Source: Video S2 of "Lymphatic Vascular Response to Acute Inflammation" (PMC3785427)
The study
The authors induce acute cutaneous hypersensitivity (CHS), a skin inflammation, in wild-type C57BL/6 mice with oxazolone, and examine lymphatic endothelial cells, tissue growth factors and lymph transport in living animals.

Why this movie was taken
It is one of four recordings (before treatment, day 3, day 7, and the untreated opposite side). File order and text indicate this is day 3 after oxazolone on the right thigh, treated side; the caption does not say so. The anaesthetised mouse was injected in the skin at the base of the tail with indocyanine green (ICG), a near-infrared dye carried in lymph. Single panel, pseudo-coloured green; brighter means more dye signal. Labels mark the head direction (up) and the inguinal lymph node (LN); the paper analyses the vessel from this node to the axillary node. The straight-edged areas are not explained. Exposure 200 ms; printed clock 0 to 53.94 s, about 0.27 s per frame; scale bar labelled "cm" (presumably 1 cm).

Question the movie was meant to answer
How do packets of dye-laden lymph move along the vessels over time, in which direction and how often?

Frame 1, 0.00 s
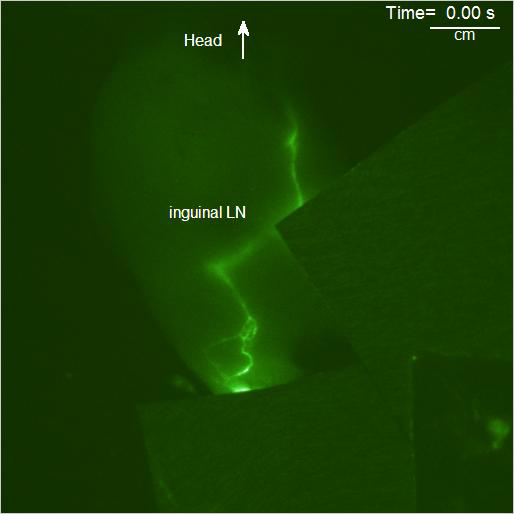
Lymph vessels are draining dye from the skin at the tail base toward the head. Blind-ended lymphatic capillaries take up interstitial fluid, and with it ICG, which binds albumin. Collecting vessels then carry it to the inguinal node and on toward the axillary node. From other work, collectors are chains of valved segments: lymphatic muscle paced by action potentials squeezes each segment, and the valves make the flow one-way, so lymph travels in packets. Inflammation could push this pump either way: extra tissue fluid stretches and stimulates it, whereas nitric oxide from immune cells can weaken it. The recording tests how often packets pass, and which way, in what is probably day-3 inflamed skin.

The route is already filled. Near the tail base, dye outlines a winding collector, fine side branches and a small mesh of interconnected channels. A single vessel continues headward to a sharp bend, then turns outward as a broader, hazier stretch, probably a deeper vessel whose light scatters in tissue. This stretch runs under a straight-edged cover and a narrow vessel emerges on the other side along the flank. The inguinal node probably lies hidden there, since the study's other recordings show a bright node at the base of this flank vessel; the flank vessel would then be its outflow toward the axillary node, as described in mice (PMC4785392). The bright spot near its upper end may be a packet, a valve region or a branch point; one frame cannot show contraction or direction.

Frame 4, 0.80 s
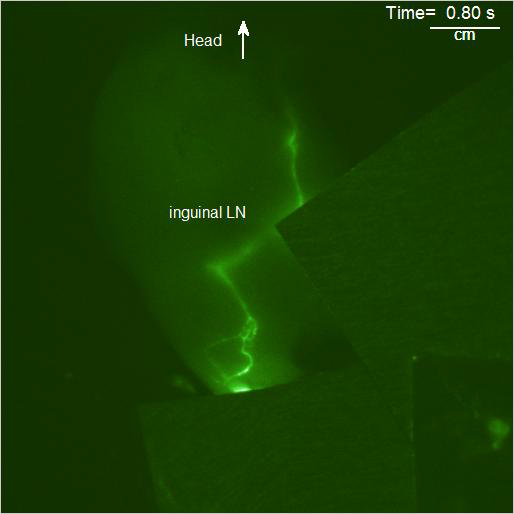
The mouse probably takes a breath here, while the flank lymph vessel seems to be finishing a stroke that began before the recording. At about 0.52 s the vessel's headward end shifts toward the midline and its bright spot swells into a blur, yet by 0.80 s both are back in place and sharp. The body outline near the chest also shifts briefly, and the vessel blurs less toward the inguinal region, so the chest wall most likely carried the vessel out of focus.

The bright spot has not advanced, which makes a fast-moving packet less likely and favours a valve region, branch point or pooled dye. Between the sharp frames, however, the spot, the stretch beyond it and the segment below all dim modestly. The segment below could still be contracted while lymph already delivered to the spot drains away, but less than a second of record cannot show where it goes. From other work, breathing can help squeeze lymph through valved collectors; the dimming starts before this breath, so it need not be the cause. Counting packets will mean separating these brief, reversible brightenings from dye that travels along the vessel.

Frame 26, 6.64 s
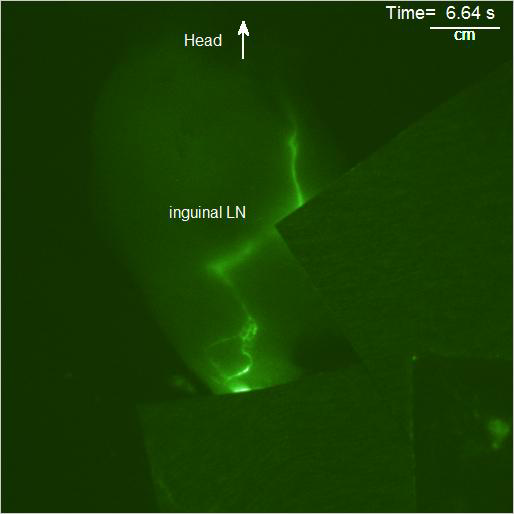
The collector between the tail-base mesh and the bend empties headward, the first clear pumping stroke here. The emptying begins at the headward end of the mesh by about 2 s, passes into the collector near 2.7 s and reaches the bend near 6.2 s, a wave of roughly 1.7 mm/s if the bar is 1 cm. By 6.64 s only a faint thread is left. Dye builds up ahead of the wave, and the bend and then the hazy stretch beyond it brighten, so the lymph is being pushed headward. Probably the lymphatic muscle squeezes this segment from its upstream end while valves block backflow; a mere pause in inflow would not pile dye up in front. The winding collector nearer the tail also dims, first beside the mesh from about 4 s, so the squeeze may spread tailward as well from a starting point near the mesh.

Meanwhile the flank vessel's bright spot fades by about 1.8 s, and the segment below it refills from about 3 s. This starts before the collector's wave reaches the bend, so the refill is unlikely to be the lymph just expelled. The brief blur at 2.63 s resembles the earlier breath, whereas the emptying is slower and the neighbouring tissue stays still.

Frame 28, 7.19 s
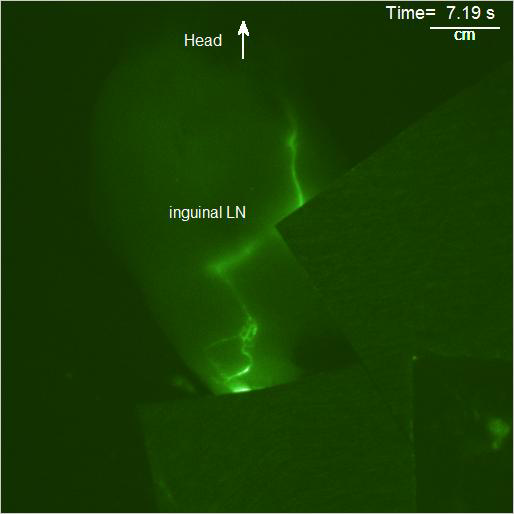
The mouse most likely takes another breath, while the emptied collector has yet to refill. At 6.89 s the headward end of the flank vessel blurs and shifts with the chest wall, its lower end stays fairly sharp, and by 7.19 s the whole vessel is nearly back in place. Similar blurs came at 0.52 and 2.63 s and a weaker one near 4.7 s, so the mouse breathes about every 2.1 s. That is slow but plausible under anaesthesia.

The collector between the tail-base mesh and the bend remains a faint thread through the breath, so this chest movement draws no visible new packet into it. Either its muscle is still contracted, or it has relaxed and awaits inflow; closed valves probably keep the dye-rich lymph at the bend from falling back. The flank vessel is still largely filled, but at 7.19 s it is dimmer just below the bright spot while the spot is slightly brighter. A stroke may be starting there, though a single sharp frame after a breath is not enough to be sure.

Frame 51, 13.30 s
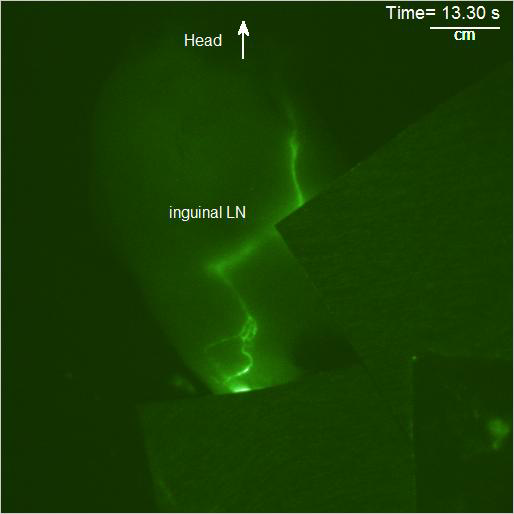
The flank segment below the bright spot makes a full pumping stroke, while the emptied collector has only begun to refill. From about 7.3 s the flank segment narrows, first next to the spot, and the squeeze spreads tailward to its lower end by about 9.4 s, roughly 4 mm/s. The spot and the stretch just beyond it gain dye, so lymph moves headward although the contraction wave runs the other way. From other work, contraction waves in isolated rat collectors often run against the flow (PMC12148206). The change persists through sharp frames on both sides of a breath near 9.1 s, so breathing does not explain it.

The segment then refills in the same order, next to the spot from about 9–10 s and at its lower end by about 13 s, as the spot fades. Relaxation may follow the contraction wave, but some lymph falling back through a leaky valve at the spot would look similar.

The collector between the tail-base mesh and the bend regains dye only at its mesh end, steadily from about 7 s. Its middle and bend end are still a faint thread at 13.30 s. Its muscle has probably relaxed, letting the segment fill slowly from upstream.

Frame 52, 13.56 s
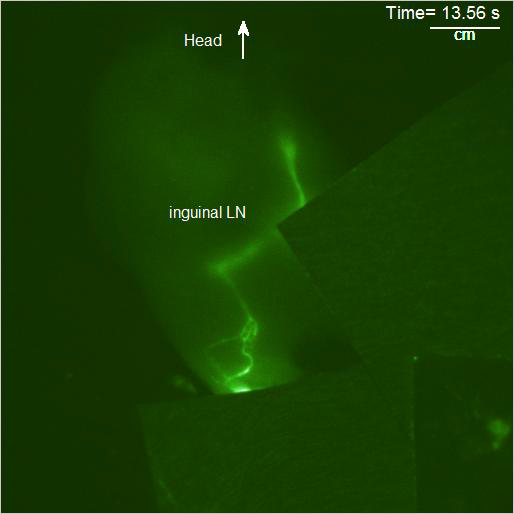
The mouse most likely takes another breath, so this abrupt brightening is not a lymph packet. Within one 0.27 s frame the headward end of the flank vessel swings toward the midline and blurs into a broad patch, while its lower end stays fairly sharp. The trunk outline near the chest also moves outward, as expected if the ribcage expands and carries the vessel out of focus. The fainter stretch beyond the bright spot blurs as well, so its apparent loss is not evidence of emptying.

Breaths at about 6.9, 9.1, 11.4 and now 13.56 s keep a spacing of about 2.2 s. The one near 9.1 s fell inside the flank stroke, but that stroke had begun almost two seconds earlier and outlasted the blur. The two rhythms can therefore be told apart: a breath lasts one or two frames, a stroke several seconds.

The collector stays partly filled at its mesh end and thin toward the bend, with no clear gain in dye during this breath.

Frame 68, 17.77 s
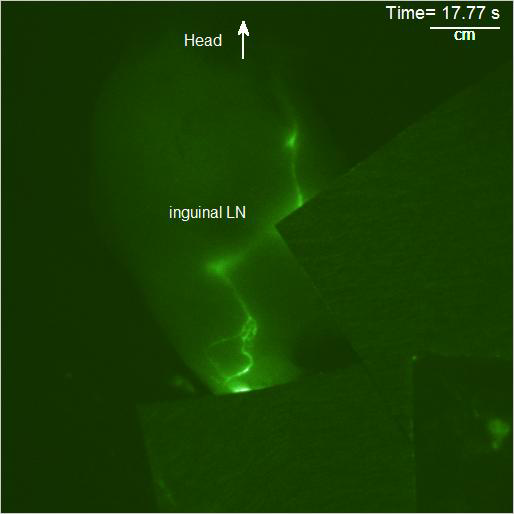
The flank vessel makes its second pumping stroke, squeezing lymph headward out of the segment below its bright spot. That segment is full at 14.36–15.4 s, then narrows from about 16 s, almost at once in its upper and middle parts and later at its lower end. Dye concentrates at the spot and fills the stretch just beyond it by about 17 s. The change outlasts the breath near 15.8 s and the vessel stays sharp, so breathing motion is an unlikely cause. The two strokes are about 8.8 s apart.

The hazy stretch upstream then empties in turn, for the first time here. It dims in its middle at about 16.9 s, and the dimming spreads toward the covered node within a second and more slowly toward the bend, which brightens. This looks like a contraction that starts mid-stretch and pushes lymph toward the node and, at least for the moment, some back to the bend. The collector is an unlikely source of the bend's gain, because its headward half is still a faint thread. Whether the lymph beyond the spot travels on cannot yet be seen.

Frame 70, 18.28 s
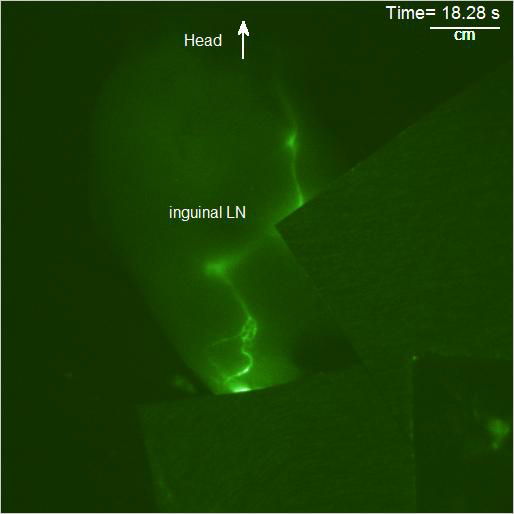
The mouse most likely takes another breath at 18.02 s, and lymph held at the flank vessel's bright spot may begin moving on toward the axillary node. During the breath, the headward end of the vessel blurs and swings toward the midline while its lower end stays fairly sharp. It is back in place by 18.28 s. Coming about 2.2 s after the last breath, this keeps to the earlier rhythm.

The vessel does not return quite as it was: the spot and the stretch nearest it are dimmer, while the faint line farther headward gains slightly. That is what onward movement of the lymph just ejected would produce. Chest pressure might have helped, but a slightly different focus after the breath could look the same, so one frame is not enough to count a packet.

The bend stays bright while the hazy stretch between it and the covered node is nearly emptied, so the bend is probably holding lymph displaced from that stretch. The collector behind the bend shows no new squeeze and is still thin in its headward half.

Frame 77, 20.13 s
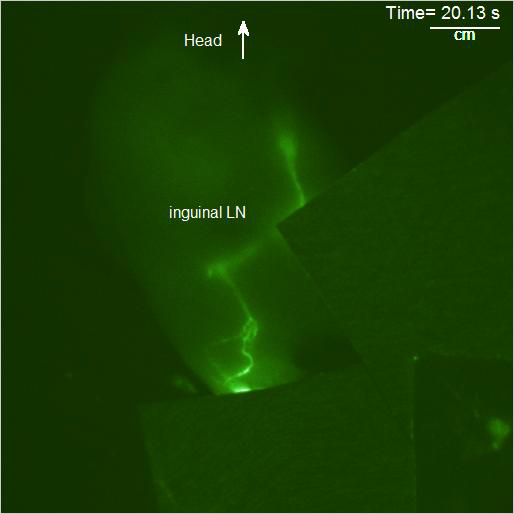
The flank segment relaxes and begins to refill after its second stroke, starting next to the bright spot at about 18.8 s and spreading tailward. Its lower end, where lymph from the node enters, is still thin at 19.9 s. This order fits relaxation spreading in the same direction as the squeeze, but some return of lymph through the spot is also possible, since the spot dims at the same time.

Upstream, the hazy stretch refills from about 18.8 s while the bend dims. Lymph that had been displaced to the bend is probably moving headward again, or the squeeze itself has now reached the bend; both may be true. No discrete front crosses the haze.

The stretch farther beyond the spot is stronger near 19.6–19.9 s than during the stroke. Because this persists in sharp frames, it strengthens the case for onward ejection toward the axillary node, although a travelling packet is not sharply resolved.

The sudden blur at 20.13 s is most likely another breath, 2.1 s after the last, not a new packet. The collector is filled only near the mesh, with no new squeeze.

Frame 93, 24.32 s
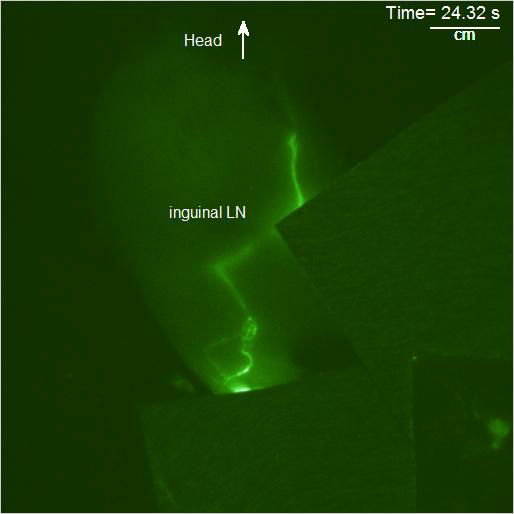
The collector between the mesh and the bend makes a second, weaker stroke, while the flank segment keeps filling. From about 21.5 s dye leaves the headward part of the mesh, then the collector's mesh end thins, as the middle and then the bend end brighten by about 23.5 s. By 24.32 s the part near the bend, a thread until now, has regained perhaps half of what it had lost, and the bend itself is recovering. This front moves headward at roughly 2–3 mm/s, about 20 s after the first squeeze. It fills an empty segment instead of emptying a full one, so it is less conspicuous.

In the flank vessel, dye forms a nearly continuous line through the spot and beyond it at 20.92–21.46 s. By 23.02 s the far stretch has faded, and it stays faint in sharp frames to 24.32 s, while the segment below is strong and ends abruptly at the spot. This fits a closed valve there, holding new lymph in a relaxed segment while the next one empties. Backflow through the spot could also add to the filling. The blur near 22.3 s is most likely a breath.

The hazy stretch stays at a lower level than before its emptying and changes little.

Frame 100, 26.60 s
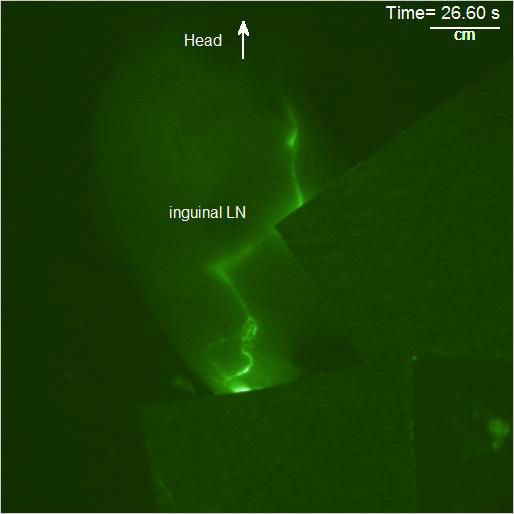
The flank segment squeezes again and visibly delivers lymph past the bright spot toward the axillary node. After a brief blur at 24.63 s, most likely a breath, the segment is still broad and full at 24.89 s. By 25.50 s it has narrowed to a thin line, most clearly just below the spot, while the spot brightens and the stretch beyond it begins to fill. That stretch is stronger and continuous by 26.60 s. The opposite changes on the two sides, lasting through sharp frames, are good evidence for a headward packet: contraction probably raised pressure enough to open a valve at the spot.

This third stroke comes about 9 s after the second, suggesting a fairly regular pump of about seven strokes per minute, slower than breathing, though three strokes are few.

The collector's second stroke is over: its mesh end stays thin while its bend end holds the new dye and the bend gains a little. The hazy stretch changes little, so the flank segment is not simply passing on a visible surge from upstream.

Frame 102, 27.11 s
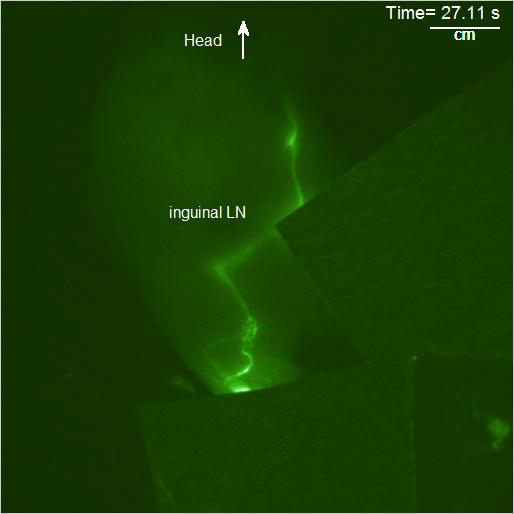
The mouse most likely takes another breath at 26.86 s, and the lymph just pumped past the flank vessel's bright spot stays in place through it. As before, the headward end of the vessel blurs and swings toward the midline while its lower end stays sharp, and all is back by 27.11 s. The 2.2 s since the last breath keeps to the rhythm.

The stretch beyond the spot is still filled after the breath, perhaps slightly fainter at its far end. Below the spot the segment is still thin overall, but it is regaining signal right next to the spot while its lower end thins further. The squeeze is probably still travelling tailward with relaxation close behind, although a little lymph slipping back through the spot could also start the refill. The spot itself is brighter than before the breath, so most of the delivered lymph has not fallen back. The stretch had already filled before this breath, which favours muscle contraction over chest pressure as the main drive.

The bend and its feeding collector show no new stroke.

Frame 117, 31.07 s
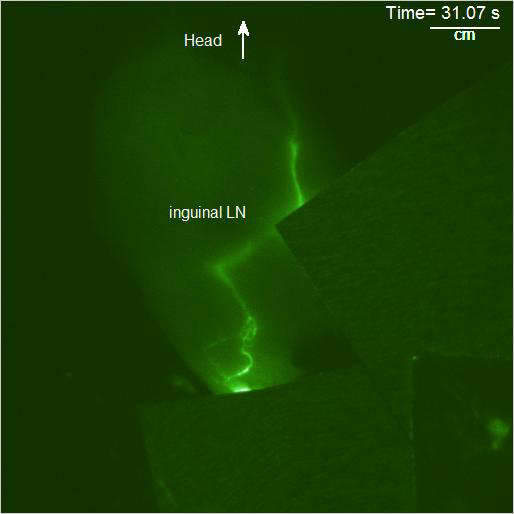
The flank segment relaxes and refills after its third stroke, and some of the lymph it delivered may be coming back. Refilling starts next to the bright spot by about 27.3 s and spreads tailward, reaching the lower end near 30.3 s at roughly 2.4 mm/s. Over the same time the stretch beyond fades from its far end first, near 28 s, then near the spot, and the spot itself shrinks last at about 29.5 s. A packet simply travelling on would leave the near end first. The observed order fits either lymph falling back through a leaky valve, or the next segment contracting from its far end tailward while still ejecting headward. The blur at 28.96 s is most likely a breath, 2.1 s after the last.

At 30.53–31.07 s a faint trace returns farther headward, although the stretch nearest the spot is dim. This suggests that part of the lymph did reach the next segment, though a slight focus change could help reveal the trace.

The bend and hazy stretch stay filled and change little, so they could supply the refill without visibly emptying. The collector shows no new squeeze, so the flank segment appears to pump more often than the collector.

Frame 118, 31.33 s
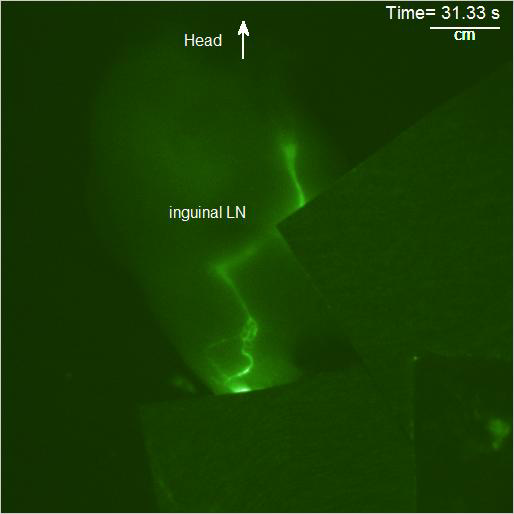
The mouse most likely takes another breath, so the flank vessel has not begun a new stroke. Within one frame its headward end swings toward the midline and spreads into a blur, while its lower end stays bright and fairly sharp and the trunk outline near the chest moves outward. The ribcage is probably lifting the vessel out of focus. This breath comes about 2.4 s after the last, and the average since 6.89 s is still about 2.2 s, or roughly 27 per minute.

The faint trace beyond the bright spot can no longer be made out, but blur alone would hide so weak a signal, so this does not show that lymph left or fell back. The segment below the spot still looks filled, as expected between strokes. If it keeps its 8–9 s rhythm, it should squeeze next near 33–34 s. The bend and the collector feeding it stay filled, with no visible response to the breath.

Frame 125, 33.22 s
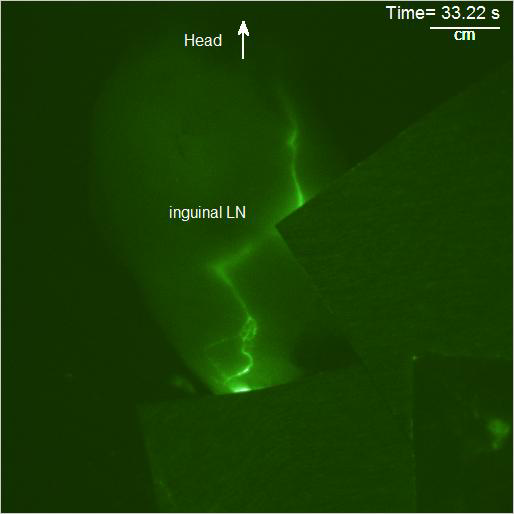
The flank segment below the bright spot squeezes a fourth time, close to when its rhythm predicted, and pushes lymph past the spot toward the axillary node. The segment is broad and full once the breath ends at 31.58 s and stays so to about 32.1 s. From about 32.7 s it narrows, first just below the spot and then in its middle by about 33.2 s, while the stretch beyond becomes a stronger line reaching farther headward. The vessel is sharp and the stroke begins before the next breath, so chest movement is an unlikely driver.

This stroke comes about 7.7 s after the third, so the four strokes average roughly 8.5 s apart, and a regular pacemaker in the lymphatic muscle is more plausible. The segment's lower end remains bright: the contraction probably began near the spot and has not reached it, as in the first stroke. The bend and hazy stretch change little, and the collector shows no clear squeeze, so the segments are not all contracting together.

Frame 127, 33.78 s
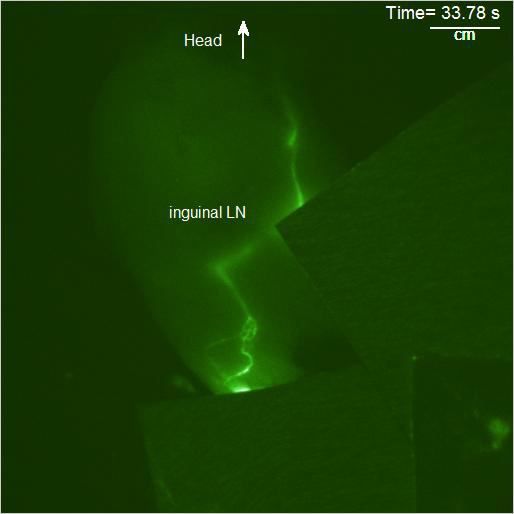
The mouse most likely takes another breath at 33.49 s, and the flank segment's fourth stroke carries on through it. The headward end of the vessel blurs and swings toward the midline, then is back by 33.78 s. At 2.2 s after the last, this breath keeps the rhythm.

Below the bright spot, the segment stays narrow and is now slightly thinner and dimmer farther down toward its lower end, while the spot becomes brighter and more compact. The muscle is probably still contracted, with the squeeze perhaps spreading away from the spot and dye collecting there. From other work, lymphatic contraction waves can run either with or against the flow while valves keep output one-way. The change is small, and focus may differ slightly after a breath.

The stretch beyond the spot stays filled, so the delivered lymph has not visibly fallen back. The bend, hazy stretch and feeding collector do not visibly change.

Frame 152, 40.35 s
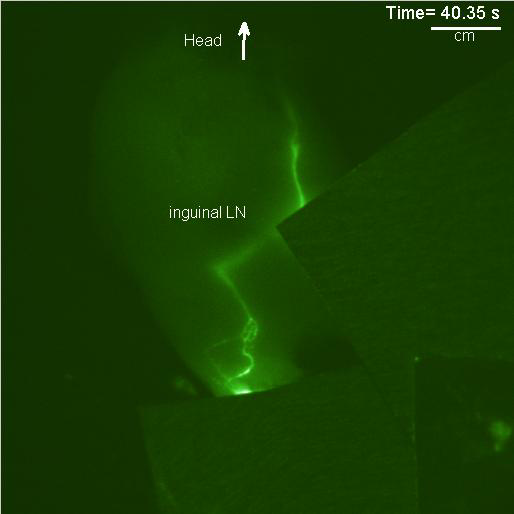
The flank segment relaxes and refills after its fourth stroke, and by the end lymph reaches farther beyond the bright spot again. Refilling begins next to the spot at about 35–35.5 s and spreads tailward, reaching the lower end near 38.3 s. As after the third stroke, the stretch beyond fades from its far end toward the spot, and the spot shrinks last. Some lymph may be falling back through a leaky valve, or the next segment may be contracting from its far end; onward travel alone would clear the near end first.

From about 39 s the stretch farther headward brightens again in sharp frames, before the breath near 40.1 s, and at 40.35 s it is a longer, continuous line. The segment below is still full, so this cannot be a new stroke by that segment. Lymph may be passing through an open valve, or refilling a next segment that has just relaxed.

The middle of the hazy stretch dims slightly only at about 39.5–40.35 s, after the flank segment has refilled, so it is not clearly the source. The collector stays partly filled, with no new squeeze.

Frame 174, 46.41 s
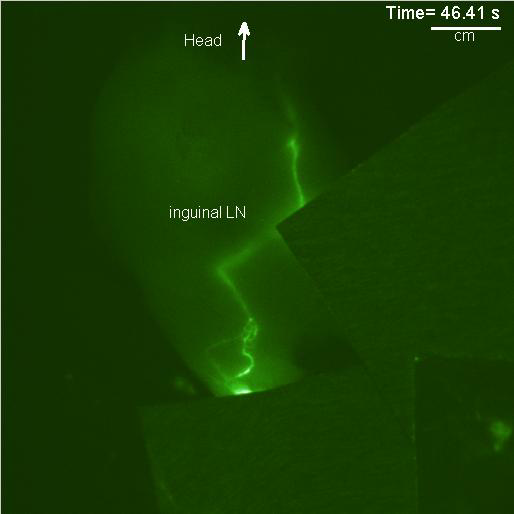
The flank segment makes its fifth stroke about 9 s after the fourth, then relaxes and refills within a few seconds. It is still broad and full at 41.14–41.43 s and narrows along its upper and middle length by 41.95 s, just before the breath at 42.22 s, so the breath did not start it. By 43.32 s it is thin and dim below a larger, brighter spot. The five strokes average about 8.6 s apart.

This stroke, too, delivers lymph past the spot: the stretch just beyond it is brightest near 42.8–43.3 s, as the segment below thins. Farther headward the line fades until about 45 s and then strengthens again by 46.41 s, when the segment below is nearly full. The delivered lymph may reach that part late, or the next segment may be filling on its own schedule.

The hazy stretch recovers slightly after a shallow dip near 41 s. By 46.41 s the collector is dimming at its mesh end, and the headward part of the mesh has dimmed since about 45 s, so another squeeze may be starting there.

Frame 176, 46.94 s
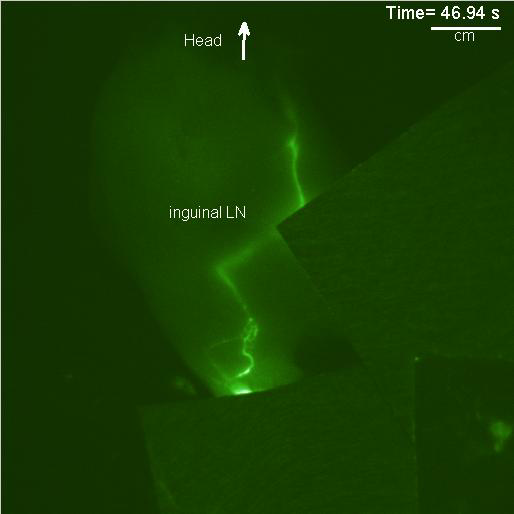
The mouse most likely takes another breath at 46.69 s, and the flank vessel stays in its filling phase through it. The headward end swings toward the midline and blurs while the lower end stays fairly sharp, and by 46.94 s the vessel is back in place.

The segment below the bright spot is still full, so this breath expels no visible volume. The spot looks slightly less compact and joins more smoothly to the stretch beyond, which remains filled. Lymph may be passing an open valve there, but the difference is small enough to be focus.

The collector appears to be starting another squeeze. Its mesh end loses dye again while its bend end grows brighter, the same pattern of emptying behind and filling ahead that opened its first stroke. The pairing of loss and gain makes a headward push more likely than a change of focus, though the wave has travelled only a short way so far.

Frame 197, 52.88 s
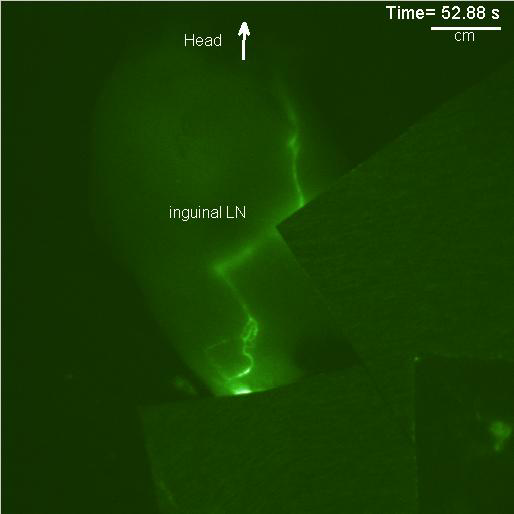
The collector makes another full stroke, and the flank segment then makes its sixth. The collector's emptying wave, already past the mesh end, runs headward and reaches the bend at about 49 s, roughly 2 mm/s. Dye piles up ahead of it near the bend until about 47.5 s; by 49.6–50.2 s the collector near the bend is down to a faint thread, as empty as after its first stroke. The bend and hazy stretch brighten as it arrives, so the lymph goes toward the node. The headward end of the mesh dims first, as before, and the winding collector nearer the tail dims later, so the squeeze probably starts near the mesh.

The flank segment stays full through 49.91 s, including a breath at 48.85 s. It narrows just below the spot at about 50.8 s, where a second breath blurs the exact onset. By 51.77 s the spot is bright and compact, and by 52.88 s the segment is thin, the spot has shrunk, and the stretch beyond is stronger and reaches farther headward in a sharp frame. This order fits contraction loading the valve region and then ejecting through it. The stroke comes about 9 s after the fifth, so the average stays near 8.7 s, or about seven per minute.

